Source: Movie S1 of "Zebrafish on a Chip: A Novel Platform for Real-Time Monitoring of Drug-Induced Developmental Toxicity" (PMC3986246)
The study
The authors build a microfluidic chip that exposes wild-type zebrafish embryos and larvae to a gradient of drug concentrations in small culture chambers. They test it with aminophylline (Apl), an anti-asthmatic drug, and record survival, hatching, body length, heart rate, body form and behaviour.

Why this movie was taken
It is the paper's only movie and documents live, hatched larvae exposed to Apl. It is ordinary transmitted-light microscopy, single view, with no fluorescent marker. The chip chambers (C1 to C7, lowest to highest) receive up to about 10 mg/ml Apl in E3 medium at 28.5°C. In one experiment, exposure began at 3 h after fertilization; in another, it began after hatching, at about 72 h. The paper does not state which experiment, Apl concentration or larval age is shown here, nor whether this clip was filmed inside the chip. No clock or scale bar is visible in the supplied frames; frame interval and magnification are not stated for the movie.

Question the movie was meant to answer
How do hatched larvae behave in the presence of Apl, and do they move, and if so in what way?

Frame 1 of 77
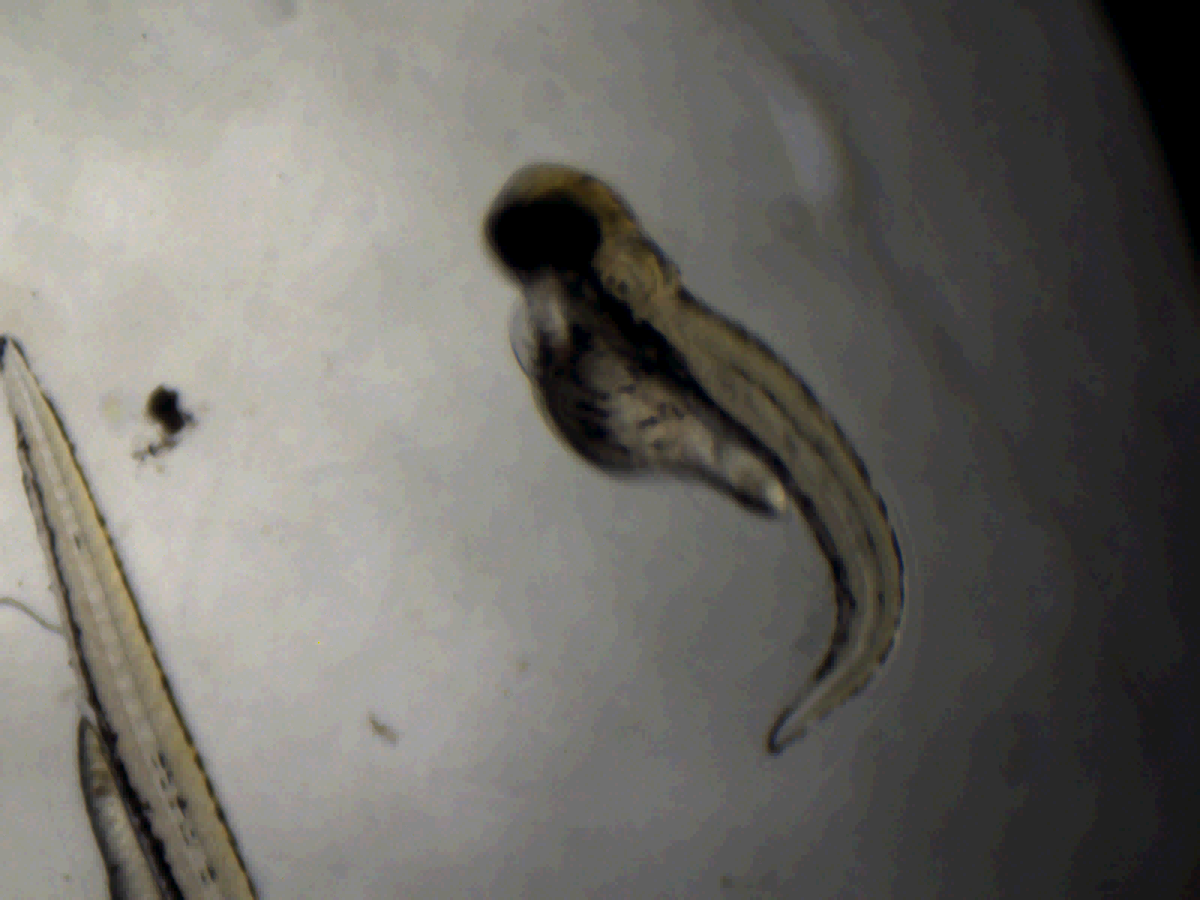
The system is a hatched zebrafish larva whose nerve and muscle circuits are being tested under aminophylline. Normally, hindbrain neurons drive spinal circuits that contract the left and right trunk muscles alternately, bending the body around the notochord to swim. Aminophylline releases theophylline, which in other work blocks adenosine receptors and inhibits phosphodiesterases, raising cAMP. It can therefore overexcite neurons and stimulate the heart, and the movie asks what movement remains.

This larva has built its main organs: a heavily pigmented eye, an ear vesicle behind it, segmented trunk muscle and melanophores along the trunk and yolk. Considerable yolk remains, so it still feeds from maternal stores, probably at around three days or slightly later. It lies on its side, and its tail curves toward the belly. Swimming bends go left and right, so this curve looks more like an axial deformity than a swim stroke, although twisting or sustained contraction could contribute. The clear bulge between head and yolk is the heart region, perhaps swollen with pericardial fluid. The end of the yolk extension and gut also stands away from the trunk, which may be abnormal.

A neighbour's tail is straight, so the curvature is not shared by every larva. One frame cannot show heartbeat or movement.

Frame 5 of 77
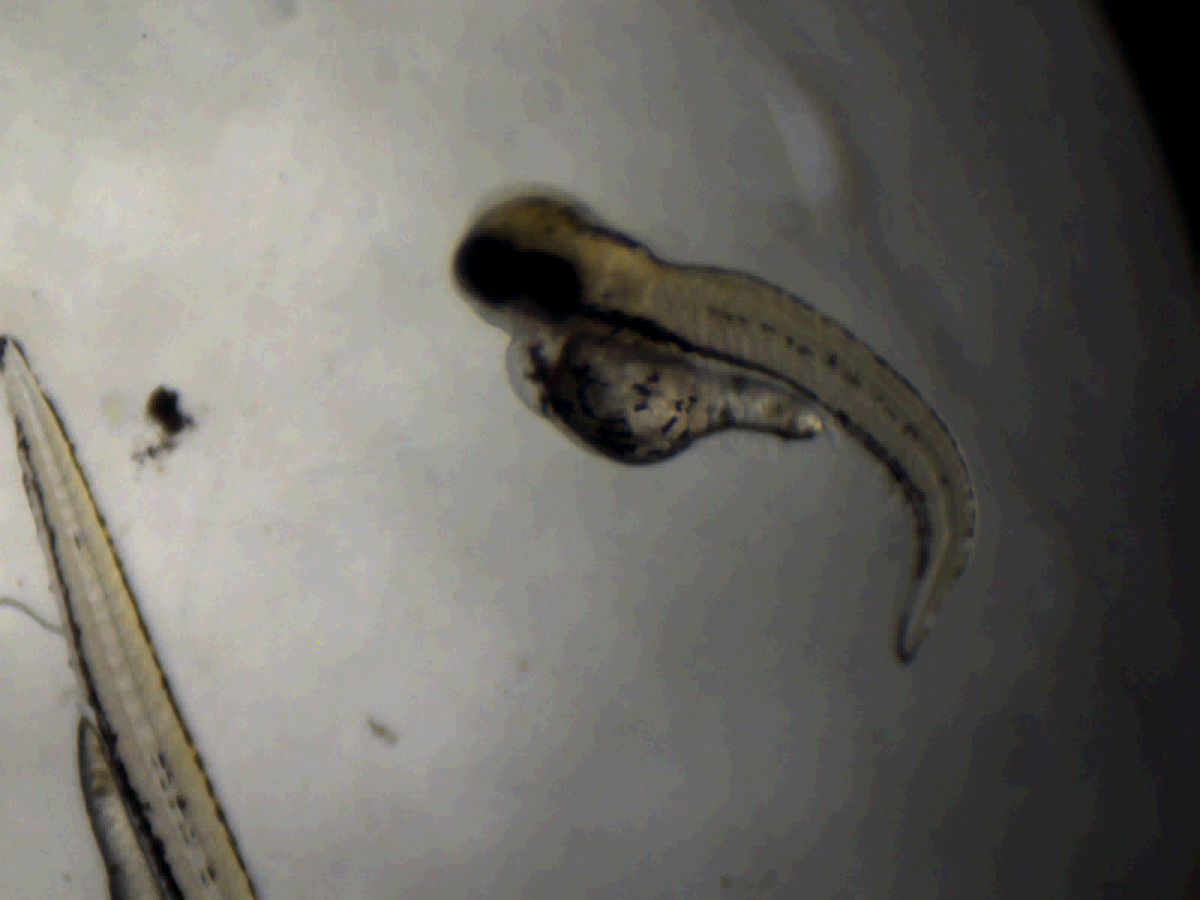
The larva's motor system still works: after holding nearly still, with a slight roll, it makes an abrupt movement that turns the body by about 20 degrees. The tail sweeps outward while the head shifts only a little, and the neighbour and loose debris stay in place, so the larva probably powers the turn itself rather than being carried by flow. Spinal motor neurons must then still be able to drive trunk muscle, though touch, spontaneous firing or a drug effect could each have triggered it.

The belly-ward curve survives the turn almost unchanged, which strengthens the case for a fixed axial deformity over a swim stroke, though sustained contraction remains possible. A bent body probably converts tail thrust into pivoting, giving little forward progress. Because the larva lies on its side, left-right bends would occur mostly along the viewing direction and be hard to see. It also rolls, exposing both eyes more clearly. The clear bulge over the heart persists in this new pose, but no heartbeat can be read.

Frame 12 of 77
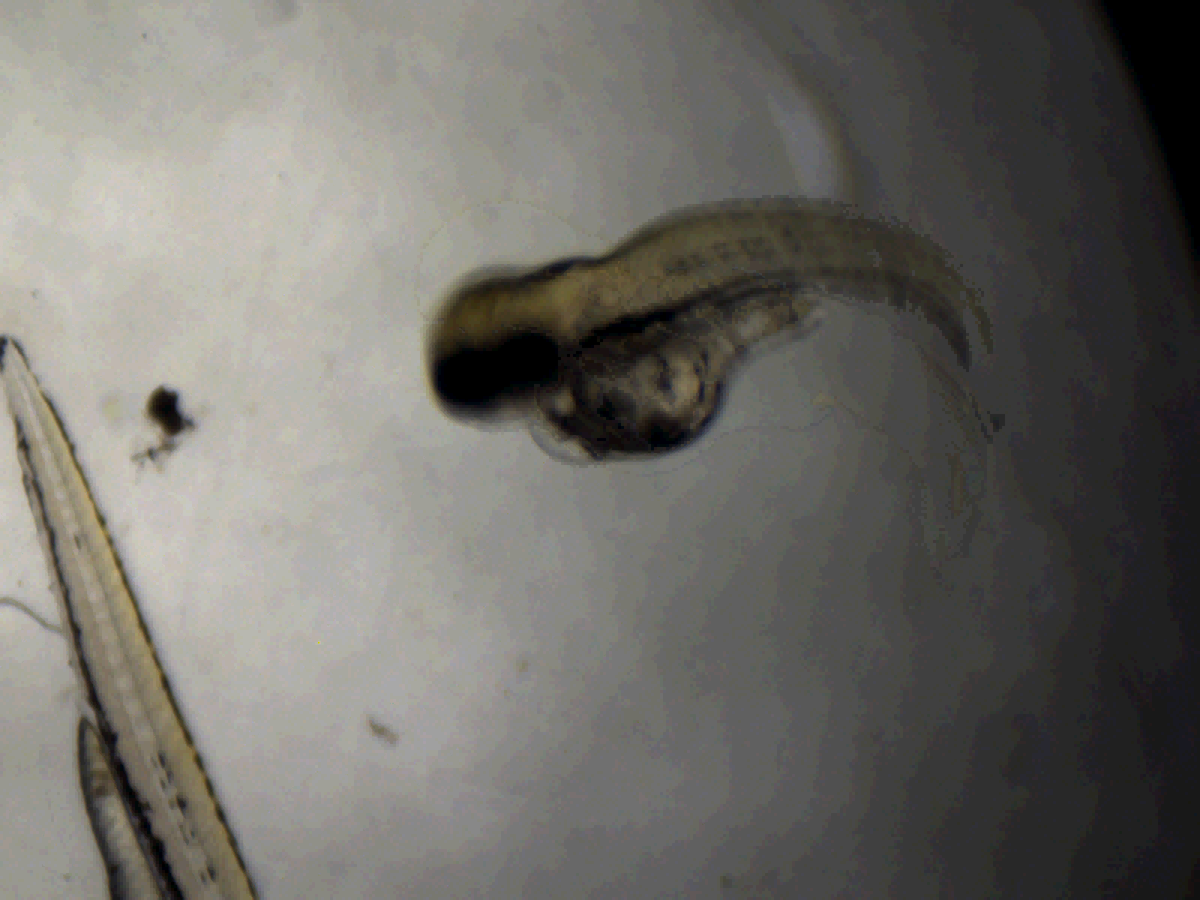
The larva moves in short bouts separated by rest, so its spinal circuits can start and stop trunk muscle activity repeatedly. After small shifts it lies almost still, then the trunk and tail blur while the head stays clearer, and within about two frames the body swings roughly 30 degrees. Motion strongest toward the tail fits muscle-driven bending, probably left-right beats along the viewing direction; the neighbour and debris remain still, arguing against flow.

The tail swings toward the back while the head dips and hardly advances. The belly-ward curve persists through the bout, supporting a fixed deformity that turns thrust into pivoting. Intermittent movement is also normal in young larvae, so the bouts alone do not reveal a drug effect; the poor progress is more suspicious.

During the pause, two otoliths show in the ear, so their absence does not explain the side-lying posture. Immature balance control, the bent body or the drug could.

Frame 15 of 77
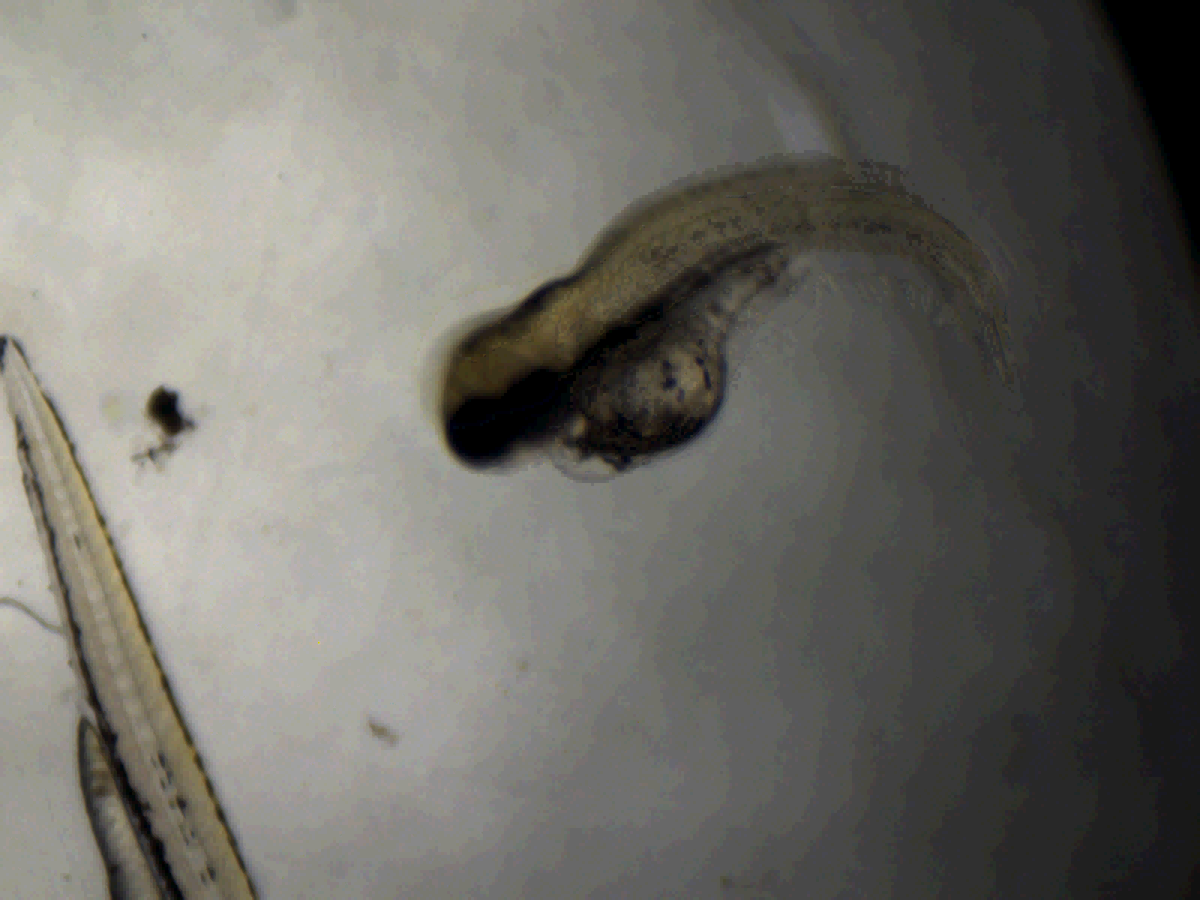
The larva finishes one turn, pauses briefly and then fires another bout, so its motor circuits have recovered enough to drive the trunk again after only a short rest. The last swing runs on for about 5 degrees, the body lies almost motionless for one frame interval, and then the whole body blurs and rotates by roughly 10 to 12 degrees in the same sense, with the head dipping and the trunk lifting toward the back. The yolk barely shifts, so the animal pivots around its heavy middle instead of travelling. Repeated turning one way is what a fixed belly-ward bend would probably produce, though a directional bias in the motor command could do the same.

The pause also shows the tail strongly curved while the body is at rest. That argues further against a swim stroke, though tonic contraction is not excluded. Both eyes overlap in view, so the larva is rolled obliquely rather than lying squarely on its side. The clear swelling over the heart persists; the neighbour stays still.

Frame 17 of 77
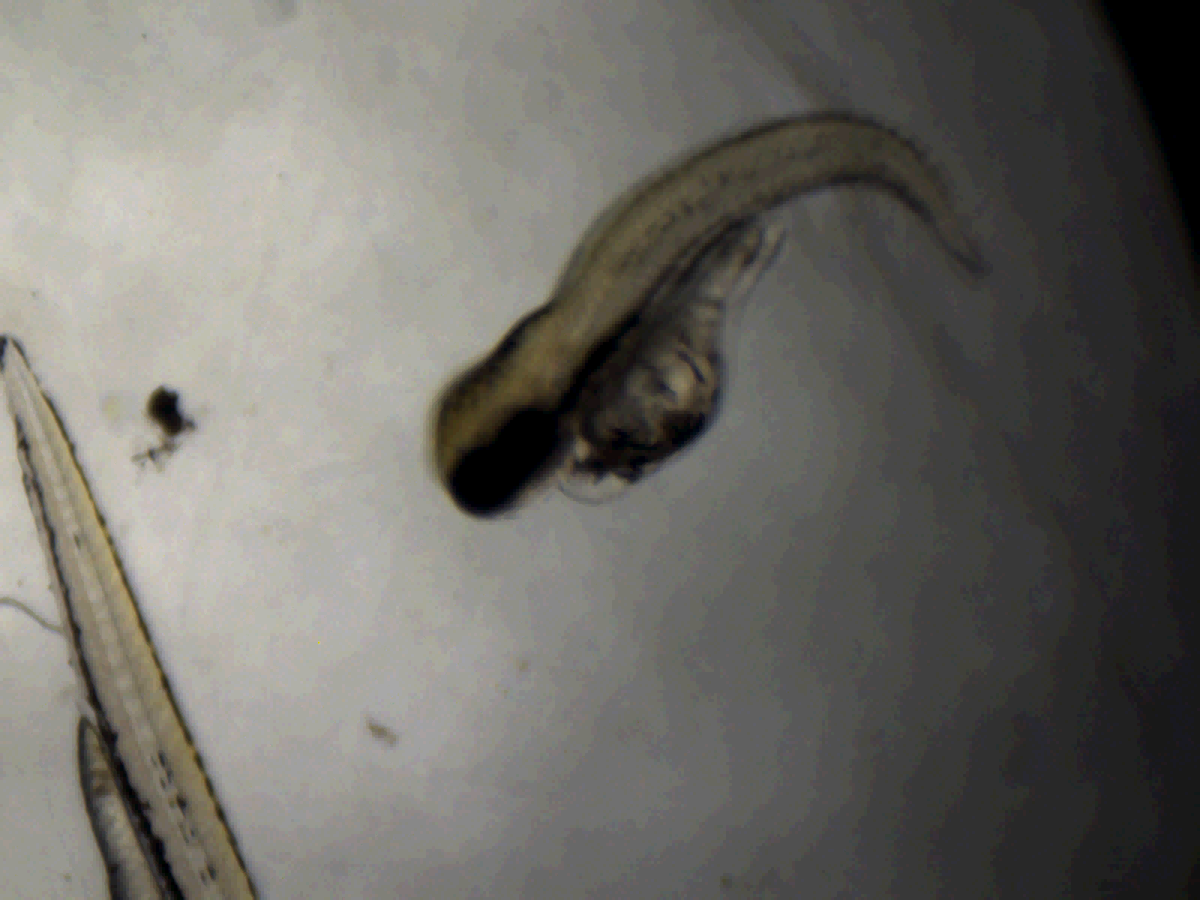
The larva is still carrying out the bout that began in the previous frames: it turns a further 13 degrees or so in the same sense, head dipping and tail lifting toward the back, while the yolk stays almost in place. The turn is spread over both frame intervals at 6 to 7 degrees each, slower than the fastest swings so far, and the trunk and yolk extension are still smeared at the end. Muscle drive has therefore probably eased without stopping. Water drag stops a small larva quickly, so weaker muscle strokes may sustain the rotation, but without a known frame interval brief coasting cannot be excluded.

The eyes now merge into one compact oval, so the larva has rolled closer to a true side view. The belly-ward tail curve persists through this roll, which makes it unlikely to be an effect of viewing angle and again favours a fixed bend of the axis, with sustained contraction still possible. The end of the yolk extension shows a double edge, but so does the moving trunk, so this is probably motion doubling rather than a membrane or swelling.

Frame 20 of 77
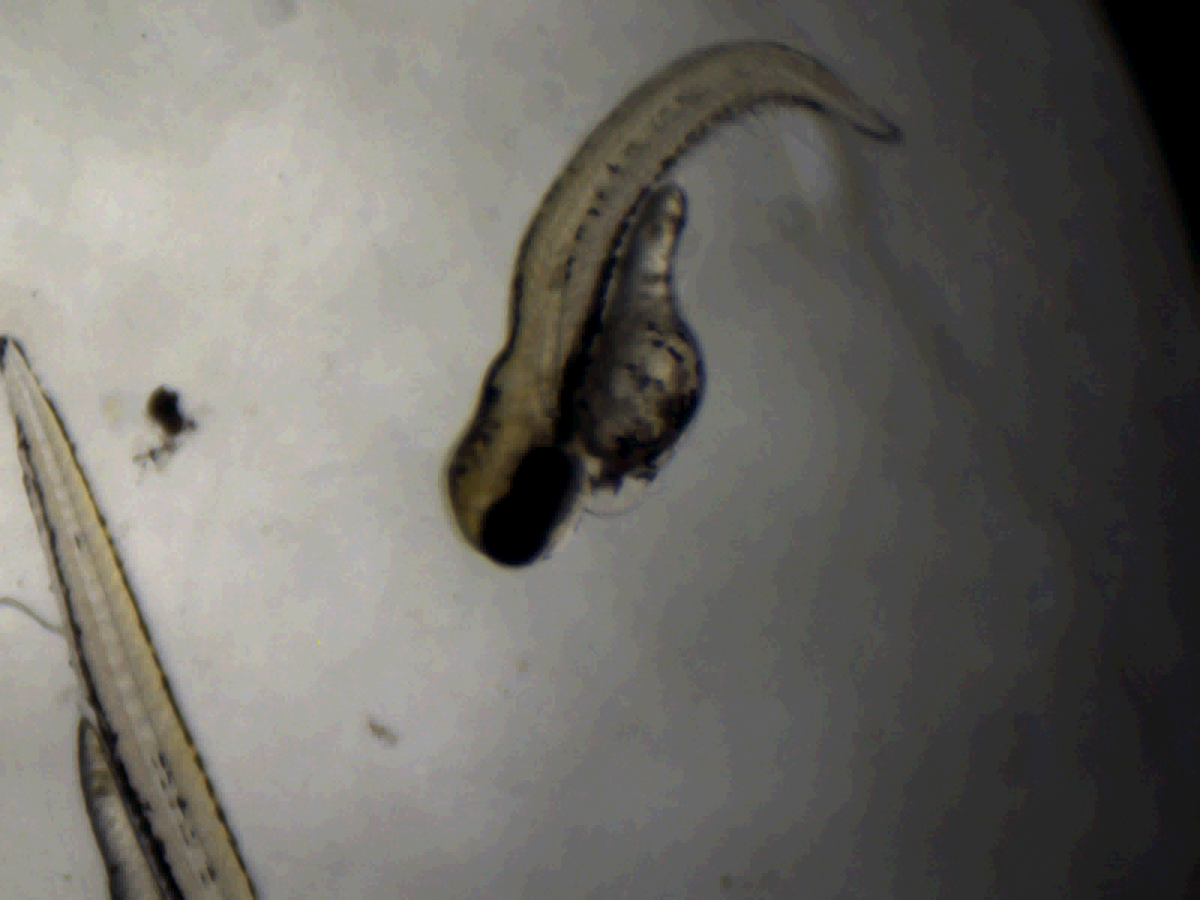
The larva stops and then fires a fresh bout almost at once, so its spinal circuits are switching the trunk muscles off and on again after only a brief gap. The earlier turn eases to a nearly still pose; then the head and trunk blur and the body pivots, for a total of roughly 20 to 25 degrees. The sense is again the same, with the head swinging toward the belly side and the tail toward the back. The yolk shifts little, so muscle work again goes into turning rather than travel.

At the rest point the tail is still curved, and fine creases or fin rays show in the fin fold inside the bend. That fold may be buckled by the curvature, which fits a lasting deformity, though sustained contraction is not excluded.

In the still pose the tip of the yolk extension has one clean outline, so no extra membrane is evident there. The clear bulge over the heart remains.

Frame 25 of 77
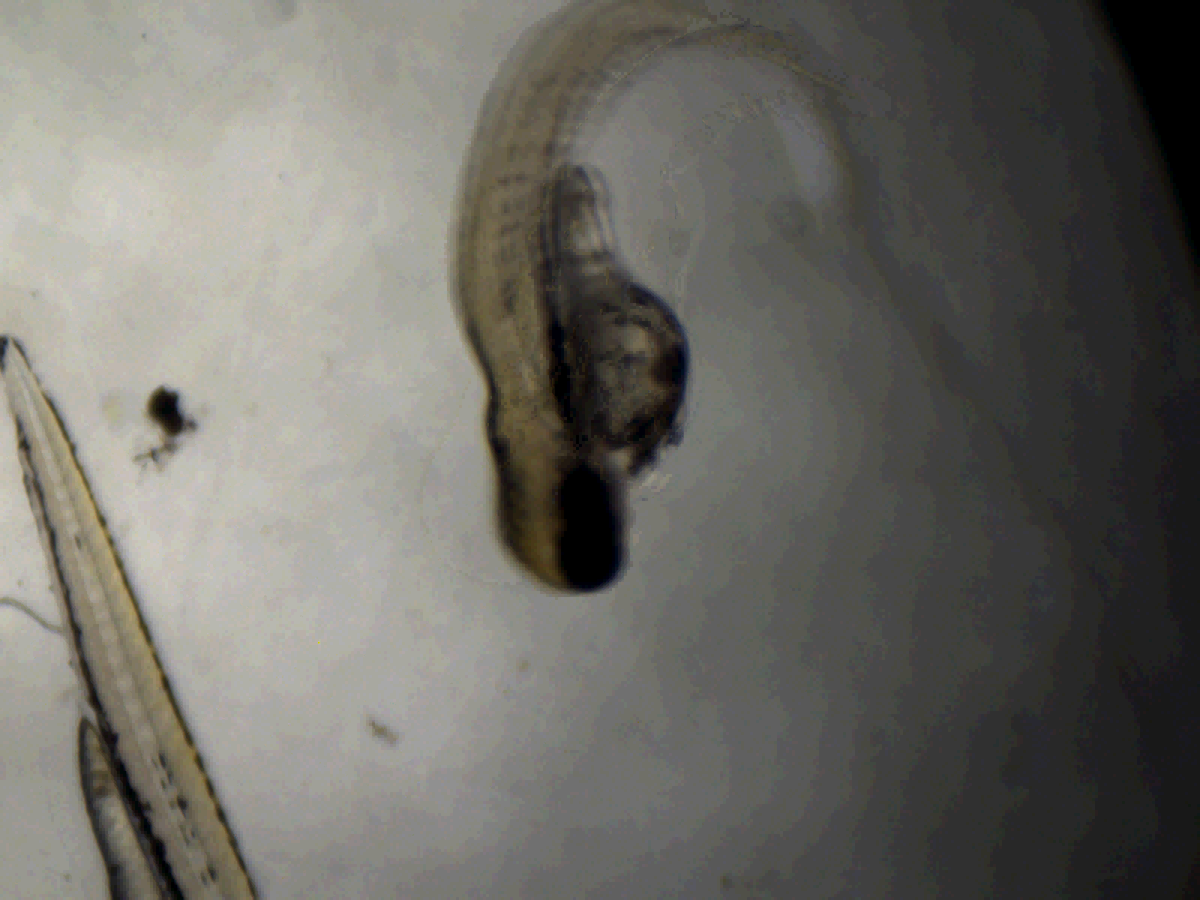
The larva rests, then starts another bout, so its motor circuits still alternate between quiet and strong drive to the trunk muscles. It lies almost still for about three frames with the tail curved and in focus. The head then blurs while the tail stays sharp, and one frame later the trunk and tail are smeared and the body has turned roughly 25 degrees.

In other work, swimming bursts progress from head to tail (PMC4183566), and this order would fit that. However, in earlier bouts the trunk and tail softened while the head stayed clearer. The larva has since turned end for end in the picture, so line-by-line camera readout explains both orders better than the nervous system does. The head again swings toward the belly side and the trunk toward the back while the yolk shifts only slightly, so effort still becomes pivoting.

The same curve at rest and during the bout favours a fixed bend, which probably biases the turning, although sustained contraction remains possible. The eye outlines narrow into one oval, so the larva also rolls as it turns. The clear bulge over the heart persists during the pause.

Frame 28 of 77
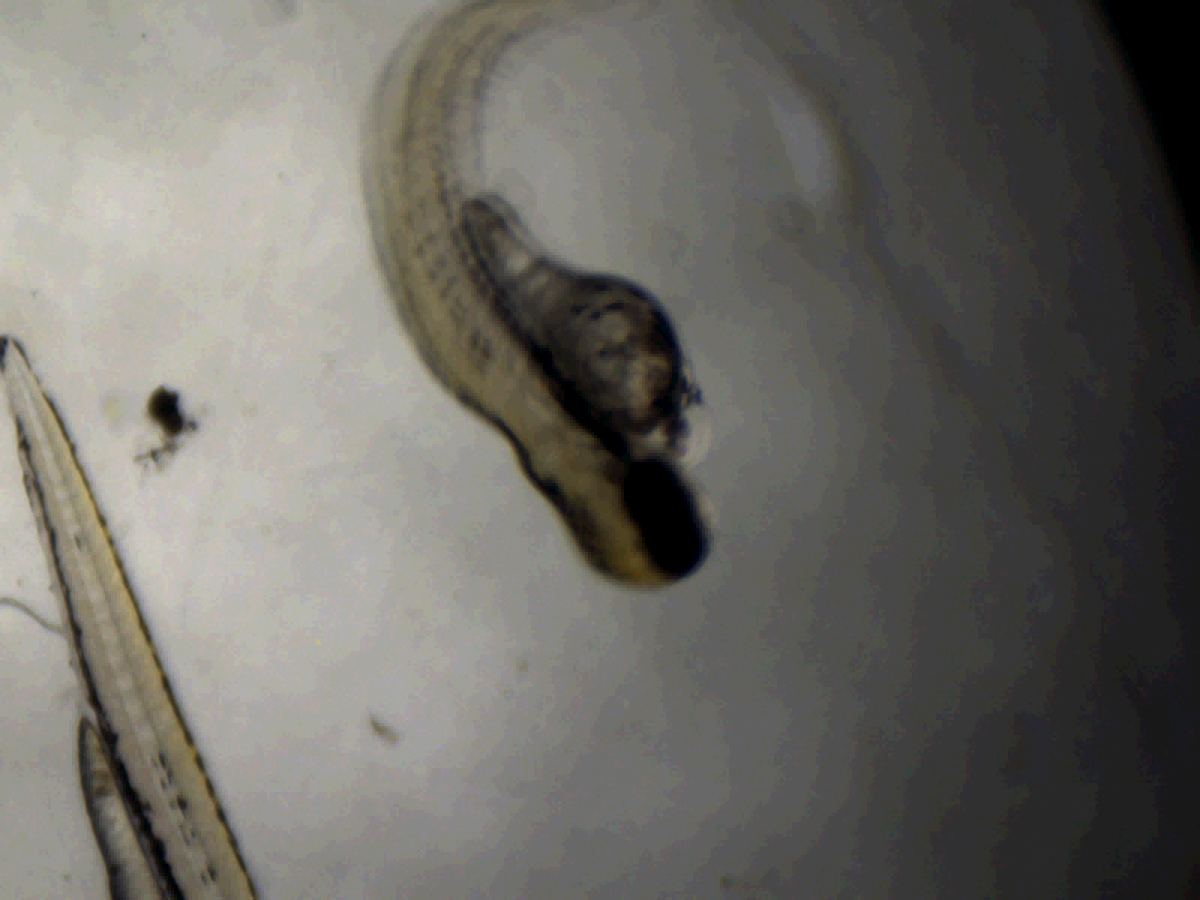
The larva's motor circuits again switch from quiet to active with little delay: the previous bout ends after about another 10 degrees of turning, the body holds almost still for a frame, and then a new bout turns it about 20 degrees more. The head again goes toward the belly side and the trunk toward the back while the yolk shifts little, so muscle force is still spent on pivoting.

The head softens first while the trunk and tail stay sharp, then the trunk smears. This repeats the order seen last time, as head-to-tail muscle activation would predict. However, the larva lay in much the same orientation both times, so camera readout could produce the same order, and a head roll could also contribute.

At rest, the pigment stripes follow the curved trunk smoothly, without a sharp kink, and the yolk extension's blunt tip stands clear of the trunk. This favours a gradual, lasting bend, though sustained contraction remains possible. The clear bulge over the heart persists.

